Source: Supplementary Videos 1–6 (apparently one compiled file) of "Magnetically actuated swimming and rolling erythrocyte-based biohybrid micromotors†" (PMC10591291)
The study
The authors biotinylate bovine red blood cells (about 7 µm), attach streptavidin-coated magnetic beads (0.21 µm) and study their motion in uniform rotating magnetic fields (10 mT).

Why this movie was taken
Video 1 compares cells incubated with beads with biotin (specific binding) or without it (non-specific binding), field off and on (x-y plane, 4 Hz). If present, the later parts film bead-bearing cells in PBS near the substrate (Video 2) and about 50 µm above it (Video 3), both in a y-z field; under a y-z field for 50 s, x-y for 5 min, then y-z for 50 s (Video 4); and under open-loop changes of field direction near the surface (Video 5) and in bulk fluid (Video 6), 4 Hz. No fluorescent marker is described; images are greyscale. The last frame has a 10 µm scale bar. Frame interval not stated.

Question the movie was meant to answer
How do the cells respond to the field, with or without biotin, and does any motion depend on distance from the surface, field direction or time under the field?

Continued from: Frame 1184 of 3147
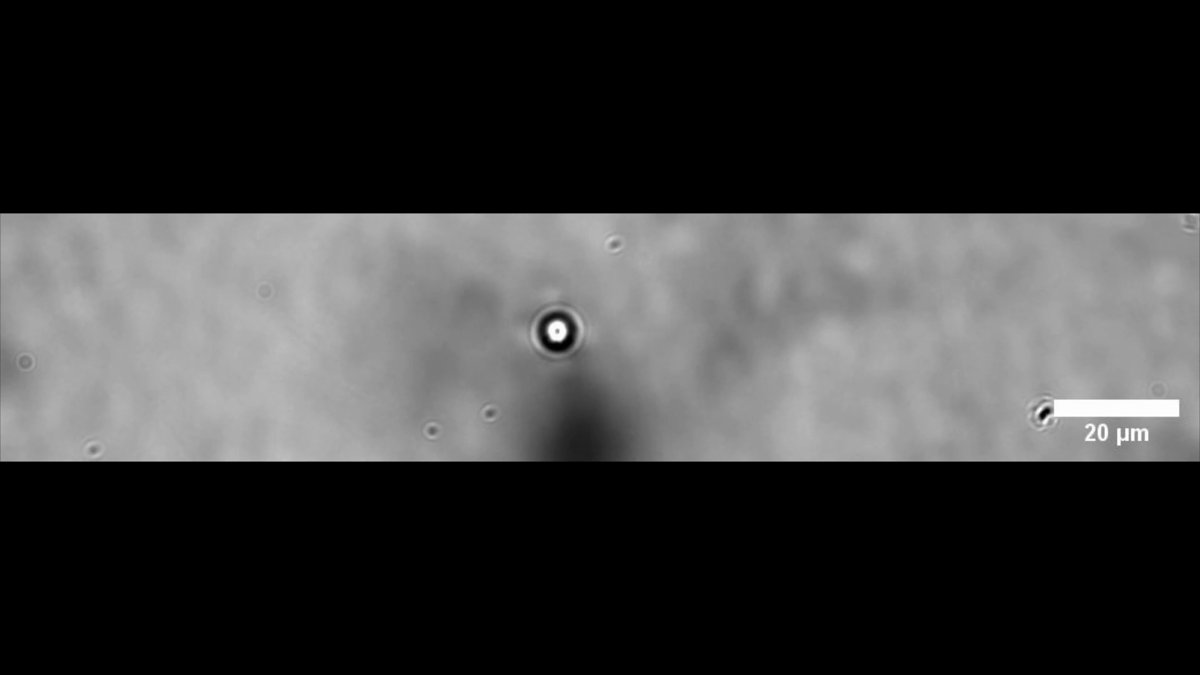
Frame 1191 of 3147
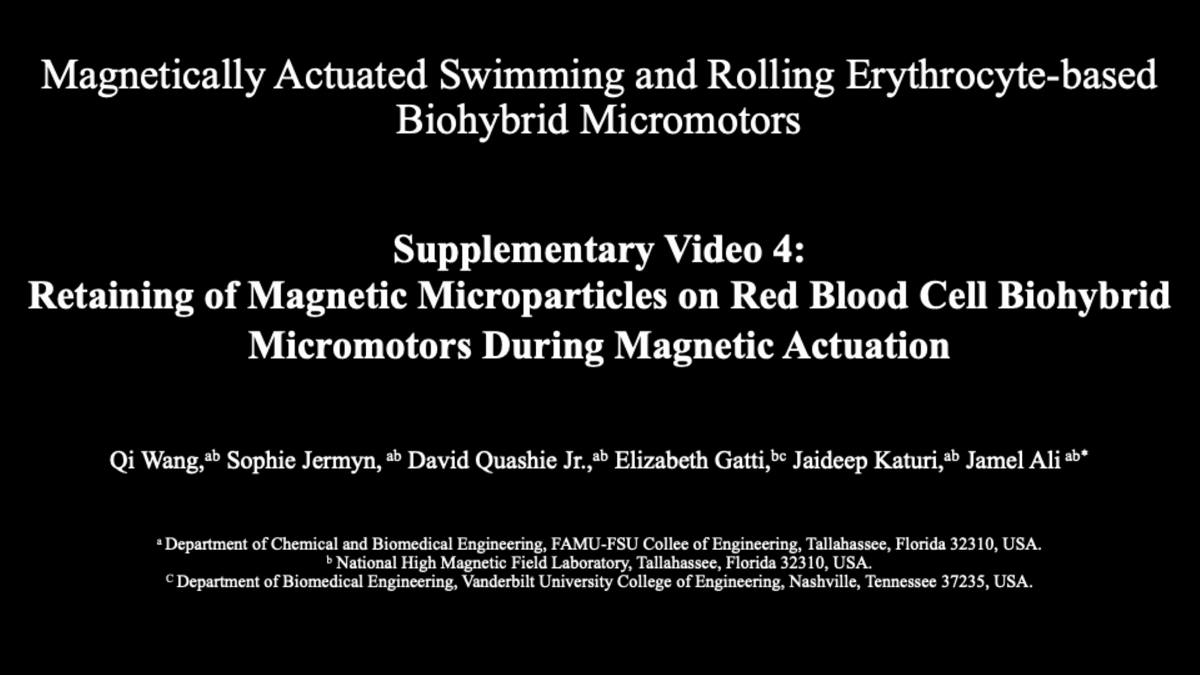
The bulk-fluid test ends with the red cell's swimming unproven: its slowing drift still fits either weak propulsion or flow. The card for Video 4 now asks whether a cell keeps its beads during repeated actuation. No cell is in view yet.

Turning a 7 µm sphere at 4 Hz in water-like fluid takes a drag torque equivalent to only about 10 pN at its edge, somewhat more near a wall. Single biotin-streptavidin bonds typically withstand tens of piconewtons or more under brief pulls, and each bead probably has several. However, a tiny bead twisting on its contact patch has a short lever arm, so local forces could be higher. The weaker step may be the membrane, where proteins could pull free of the skeleton.

If the same cell rolls similarly in the first and last y-z periods, it has probably kept enough magnetic load to turn, though not necessarily every bead. Slower rolling could mean bead loss, but also substrate adhesion or a shape change.

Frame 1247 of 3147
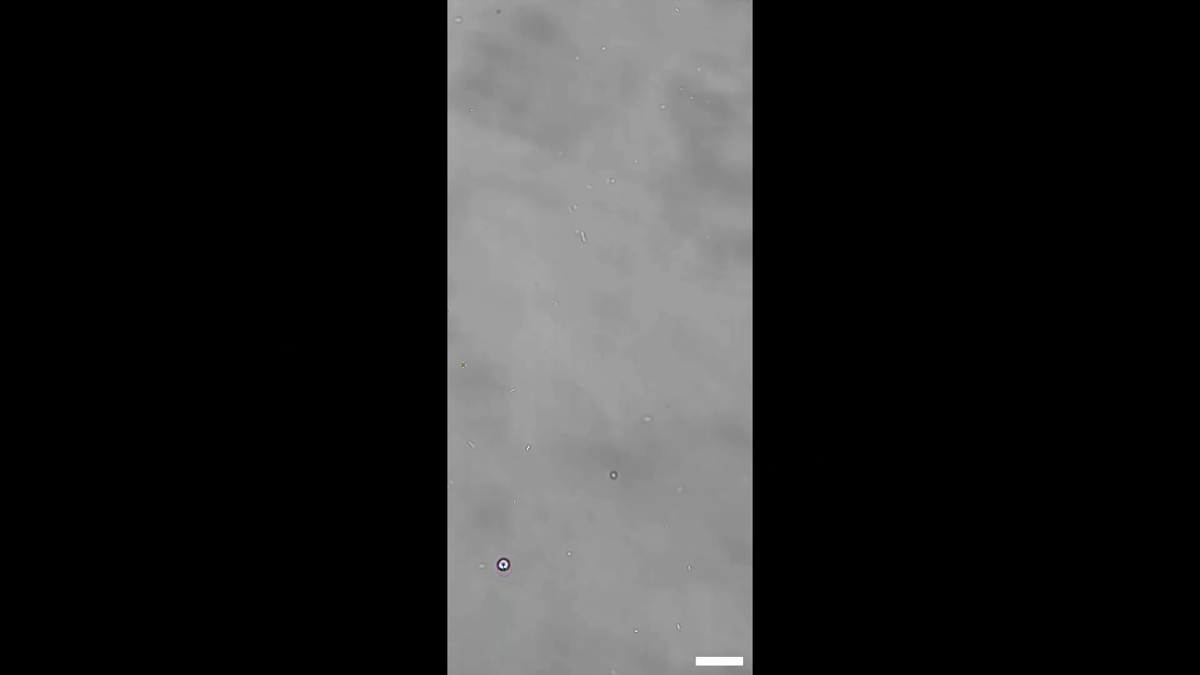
The retention test begins with what is probably a single red cell, round with a dark rim and bright centre, and far from any similar-sized neighbour that could stir or pull it. Its width is about 0.3 of the unlabelled scale bar. If the bar were 10 µm, the body would be only 3 µm wide, too small for a bovine erythrocyte, so the bar probably stands for about 20 µm here. No bead patch is resolved, so there is no visible starting load to compare with later. Retention will have to be judged from how well the cell moves in the two y-z periods.

The short rods scattered around it point in different directions. Free bead chains in a y-z field should share one projected axis, so the field may be off, or these rods may be stuck or non-magnetic, possibly even bacteria. A smaller ring-like body could be a vesicle or debris. If the rods are stuck, they make good fixed references for travel, but this single view shows no motion yet.

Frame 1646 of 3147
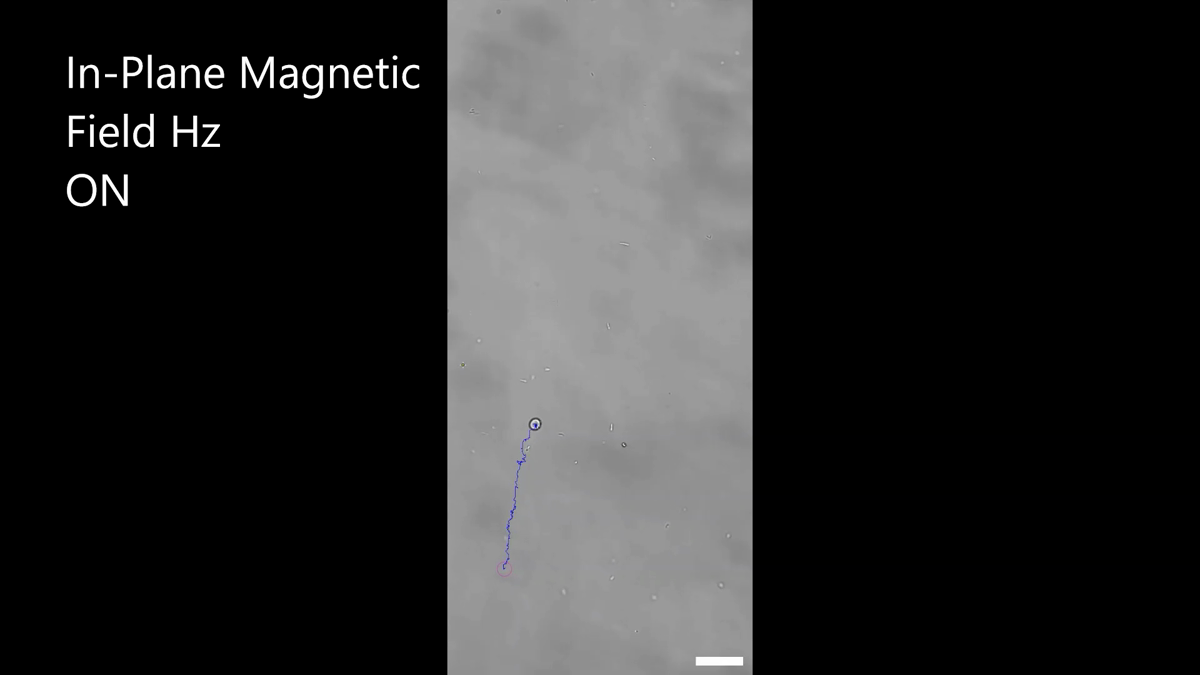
The red cell rolls effectively in the y-z field and loses most of that travel when the field turns in its own plane, as wall traction predicts. "Hx" and "Hz" probably name the rotation axes. About an axis parallel to the substrate, the cell covers some seven diameters on a nearly straight path by the time that label disappears. Spun like a top, it adds less than three diameters, wandering more sideways. Playback speed may differ between phases, so exact speeds cannot be compared.

The ring-like body is a useful control: it barely advances during rolling, then shifts the same way as the cell during the in-plane phase by roughly half as much. The remaining travel is therefore probably partly drift. The cell stays round, with a changing dark-bright pattern that may reflect height or turning.

Many rods have changed position and still point different ways, so I withdraw them as fixed references; they are probably not free magnetic chains, and bacteria remain possible. Bead retention awaits the second roll.

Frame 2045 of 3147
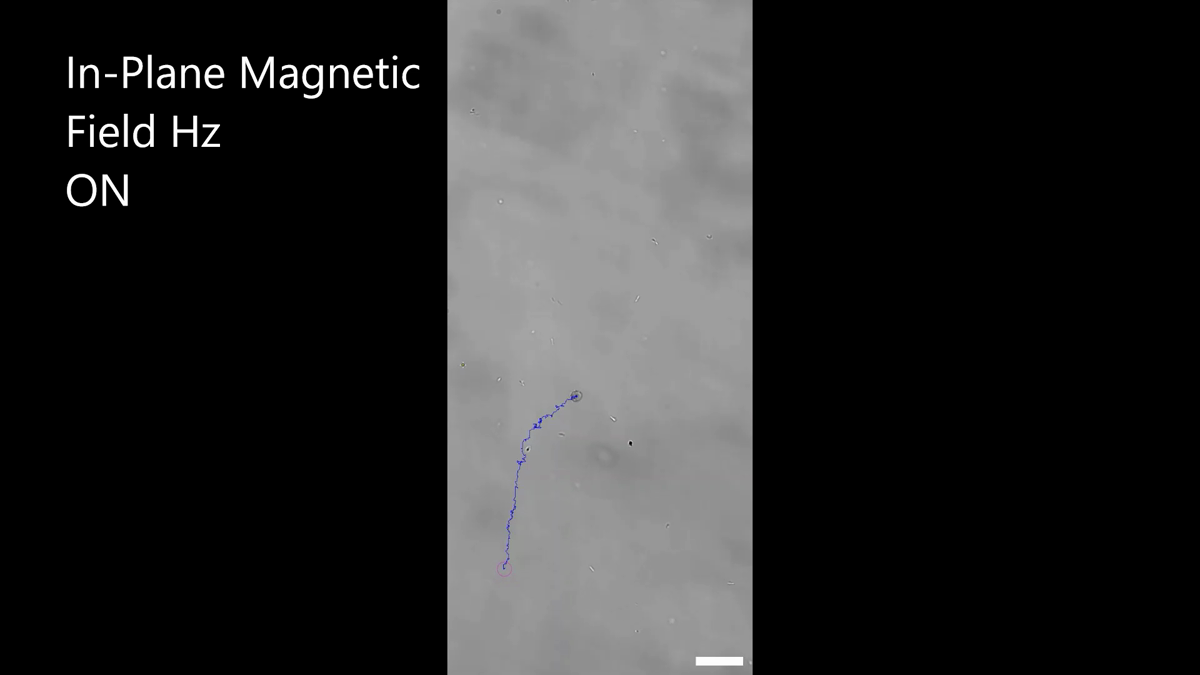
The red cell keeps moving under the in-plane field, but drift now looks like the main cause. It travels another three to four diameters, slowly at first and faster later, and its path bends well away from the rolling direction. A large, blurred body, perhaps another red cell at a different height, appears to move broadly the same way about twice as fast. That would fit a slow current that strengthens away from the wall, with the bead-bearing cell spinning in place while being carried. Weak propulsion from an uneven bead load or slight tilt of its spin axis could still contribute.

The ring-like body shifts slightly, becomes a compact dark spot and then stays put, so it has probably settled and stuck. It no longer reports flow, but with another stationary particle beside the track it rules out stage movement.

The cell remains round, and its changing rim contrast probably reflects height or orientation. Without resolved beads or turning, retention still awaits the second roll.

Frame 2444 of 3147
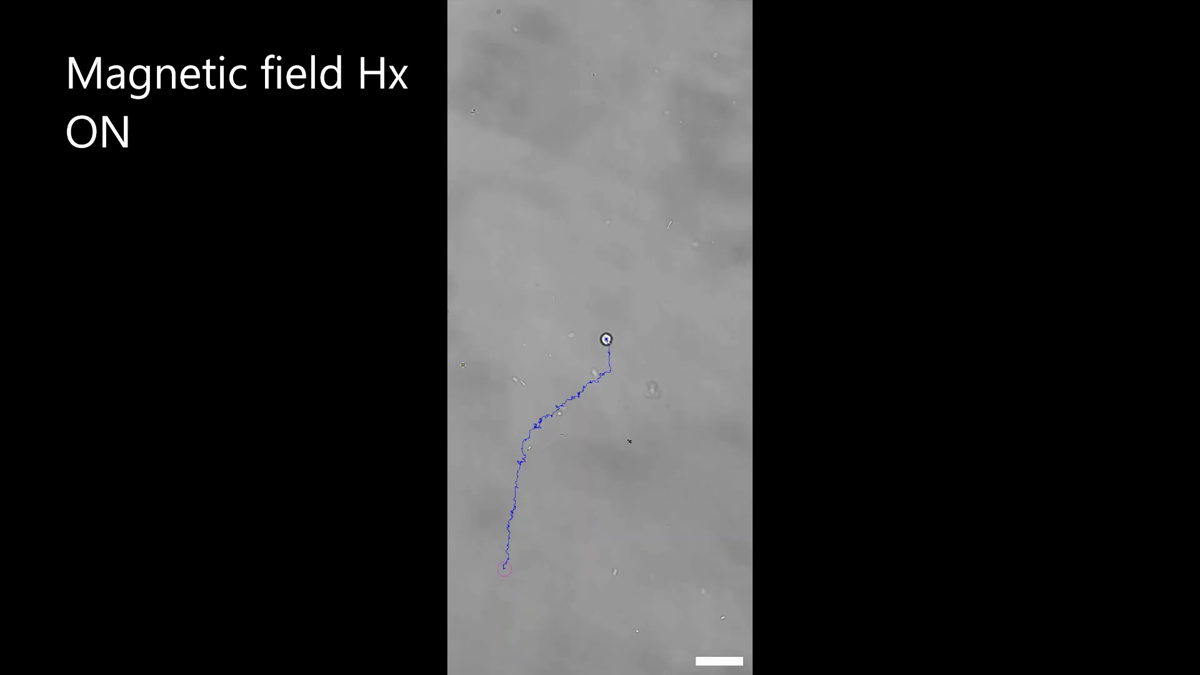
The red cell rolls again when the y-z field returns, so it has probably kept enough bead load for the field to turn it after the long in-plane phase. Under the in-plane field it wandered about three more diameters obliquely. Once the label changes, it turns sharply and covers a little over two diameters on a straight path, close to its first rolling direction.

The neighbouring blurred body helps separate rolling from flow. It outpaced the cell about twofold during the in-plane phase, but barely moves while the cell rolls. This reversal does not depend on playback speed, although the neighbour is also sharpening and has probably sunk into slower fluid near the wall. It is pale and cell-sized, perhaps a ghost. The settled dark spot stays put.

The cell remains round, with no visible sign that the membrane failed under torque. Its sharper dark rim probably reflects height or orientation. Beads remain unresolved, so some could have been lost; the second roll is still too short to compare speeds.

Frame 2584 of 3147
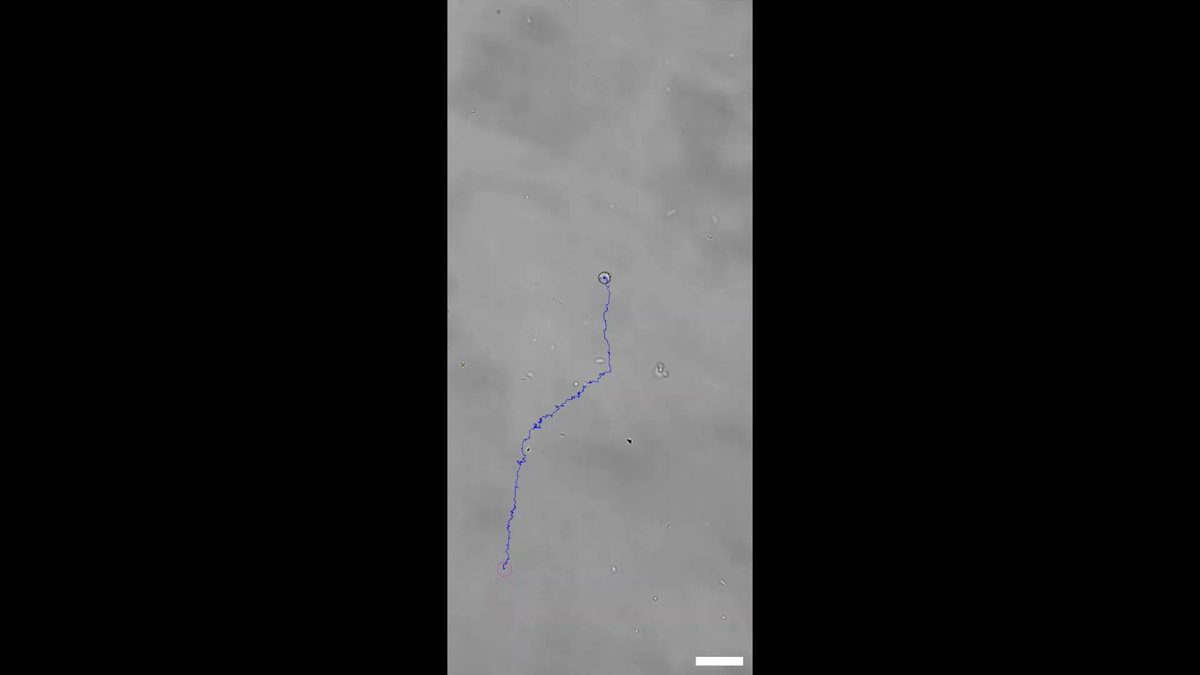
The red cell completes a second roll nearly as long as its first, the best evidence so far that it kept enough bead load to follow the field. It adds about four diameters on a nearly straight path, making about six since the in-plane phase, against about seven originally. The y-z labels last about as long each time and the in-plane label about five times longer, close to the stated 50 s and 5 min, so playback is roughly even and speeds can be compared. Assuming a 20 µm bar, the cell rolls at 0.8–0.9 µm/s both times but moves at only about 0.2 µm/s under the in-plane field. Rolling is therefore roughly one percent of slip-free travel at 4 Hz. The cell probably spins on a lubricating fluid layer, though turning slower than the field is possible.

Its advance varies, then slows just before and after the label disappears, as the rim pales and the interior looks grainier. Switch-off, or a change in height or orientation, could contribute.

The neighbour now moves the same way about one-third as far, so my "barely moves" contrast weakens: some shared drift, or its own rolling, is likely. It also sharpens into an irregular cluster, making a ghost less likely. The settled spot stays fixed.

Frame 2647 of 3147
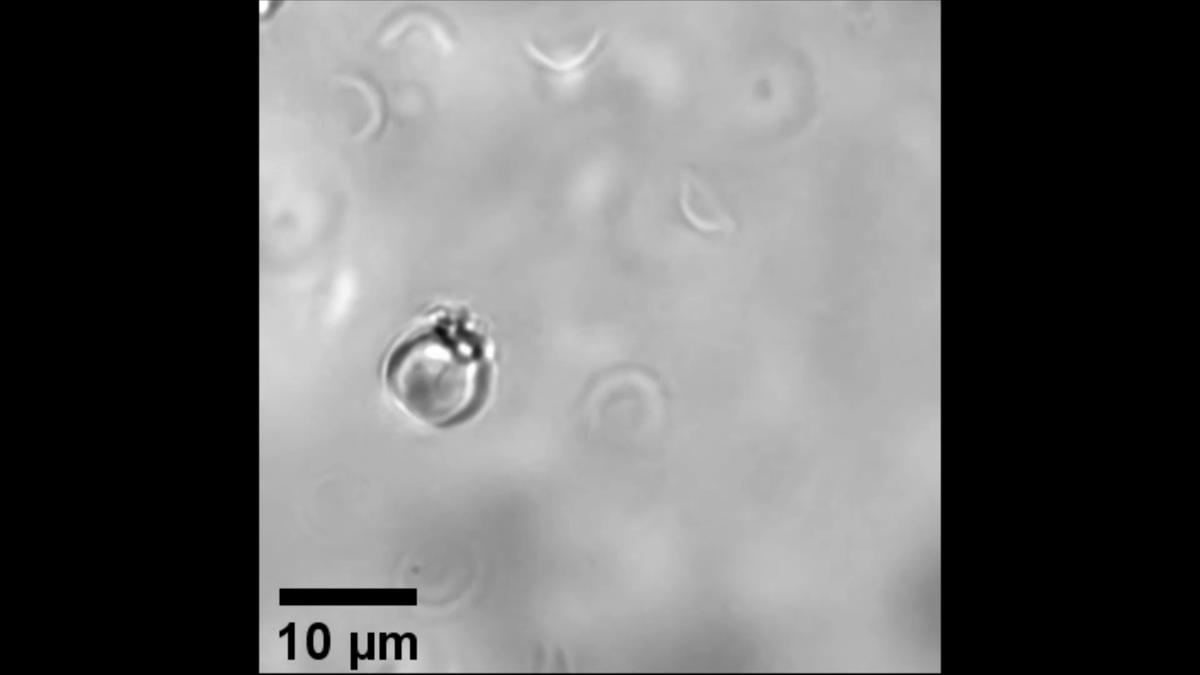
The red cell entering the steering test is the first here with an obvious candidate magnetic load: a dark, granular patch about 3-4 µm across, seated on one side of a body roughly 7-8 µm wide. Its grains are probably clustered beads held by biotin-streptavidin bonds, although folded membrane or debris could look similar. Such a lopsided load probably arises when beads bind as a clump rather than spreading evenly.

The patch gives the missing orientation mark. If the cell truly rolls, the patch should pass over and under the body about once per field cycle. The cell cannot steer itself, so turning the field's rotation axis should redirect wall traction, with the path turning to match. The card calls this rolling, but this single view shows no motion yet.

The faint rings and crescents nearby, several about 5-6 µm across, are probably ghosts or defocused red cells. If unattached, they can report drift.

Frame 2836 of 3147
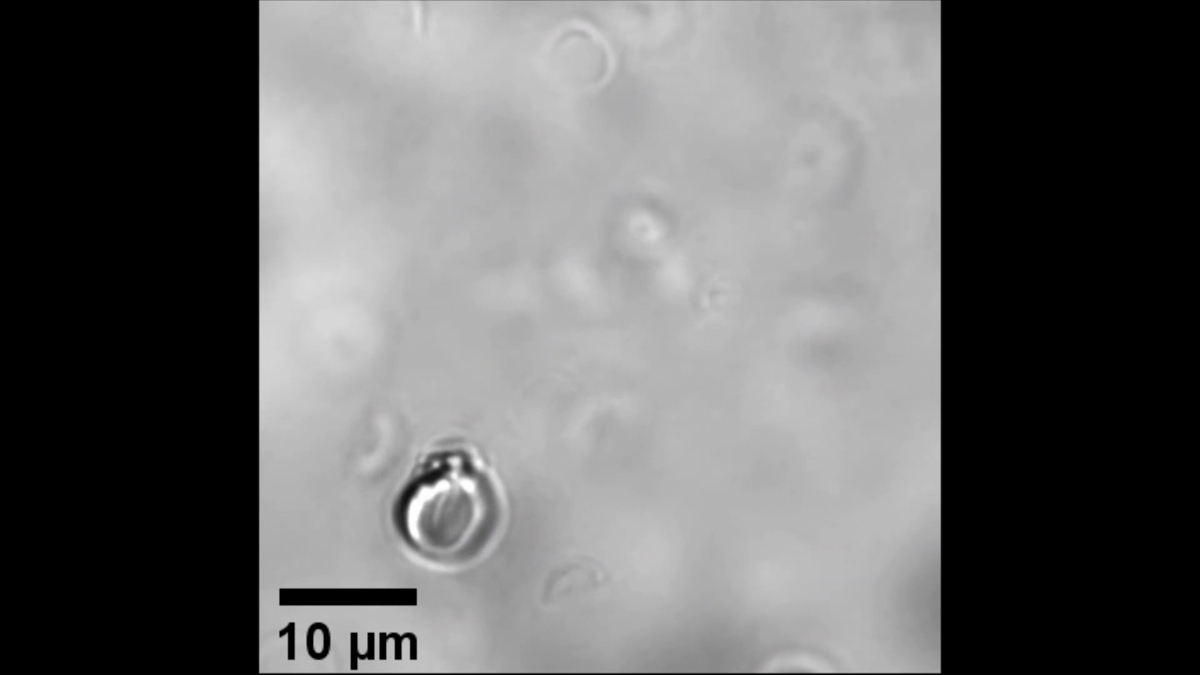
The red cell obeys changes in field direction: it rolls about 24 µm, turns nearly at right angles for about 26 µm, then covers about 33 µm and finally a fourth leg of about 25 µm, which takes it back near its start. It rests at each corner with its patch almost unchanged, as if the field were briefly interrupted while it was redirected. A steady current would not produce such corners, so redirected wall traction is the likely cause. Separate bead-rich clumps and a short chain of rounded bodies travel in the same direction as the cell on successive legs, while the faint rings behind them do not. That is expected if one uniform field drives every magnetic body.

The patch corrects my prediction that it would pass over and under the cell: it stays mainly on the right-hand side of travel, sometimes leaning over the cell's face, and swings round with each turn. The beads therefore probably sit near the hub of the spin axis, with attachment firm enough to reorient the whole cell.

The outline is not always round: between rests it becomes triangular or heart-shaped, with the patch along the flattened side. A cupped cell seen at different tilts, or a membrane bent by the bead load, would both look like this.

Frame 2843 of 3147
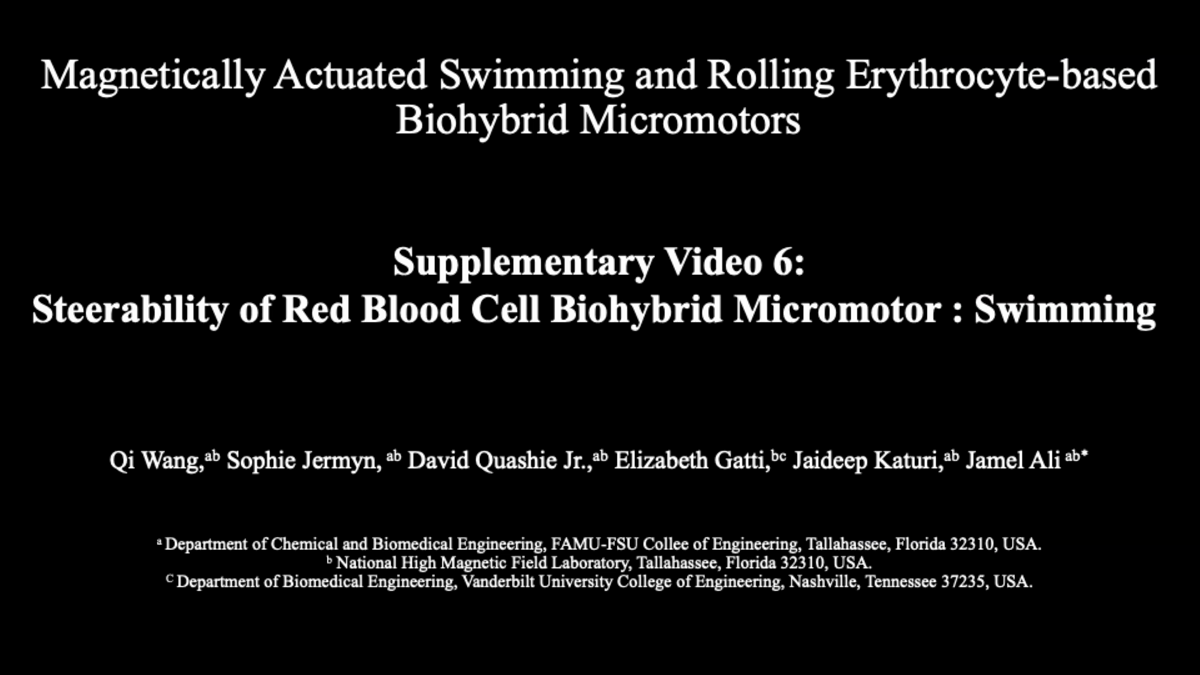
The rolling test ends with the patch-bearing red cell near the point where it began, and the card for Video 6 asks whether a red cell can be steered when it has no wall to push against.

Path geometry could separate the two mechanisms. A roller travels across its spin axis, as the side-mounted bead patch suggested. A swimmer with a chiral cell-bead shape should travel mainly along that axis, so a visible patch at the hub would lead or trail. The drifting cell of Video 3, which moved at right angles to the earlier roller, would fit that second pattern but could not exclude flow. Sharp turns following the field would help answer that objection. Sinking remains a complication: at a typical 1–2 µm/s, a cell 50 µm up would reach the wall within about a minute and could start rolling. No cell is in view yet.

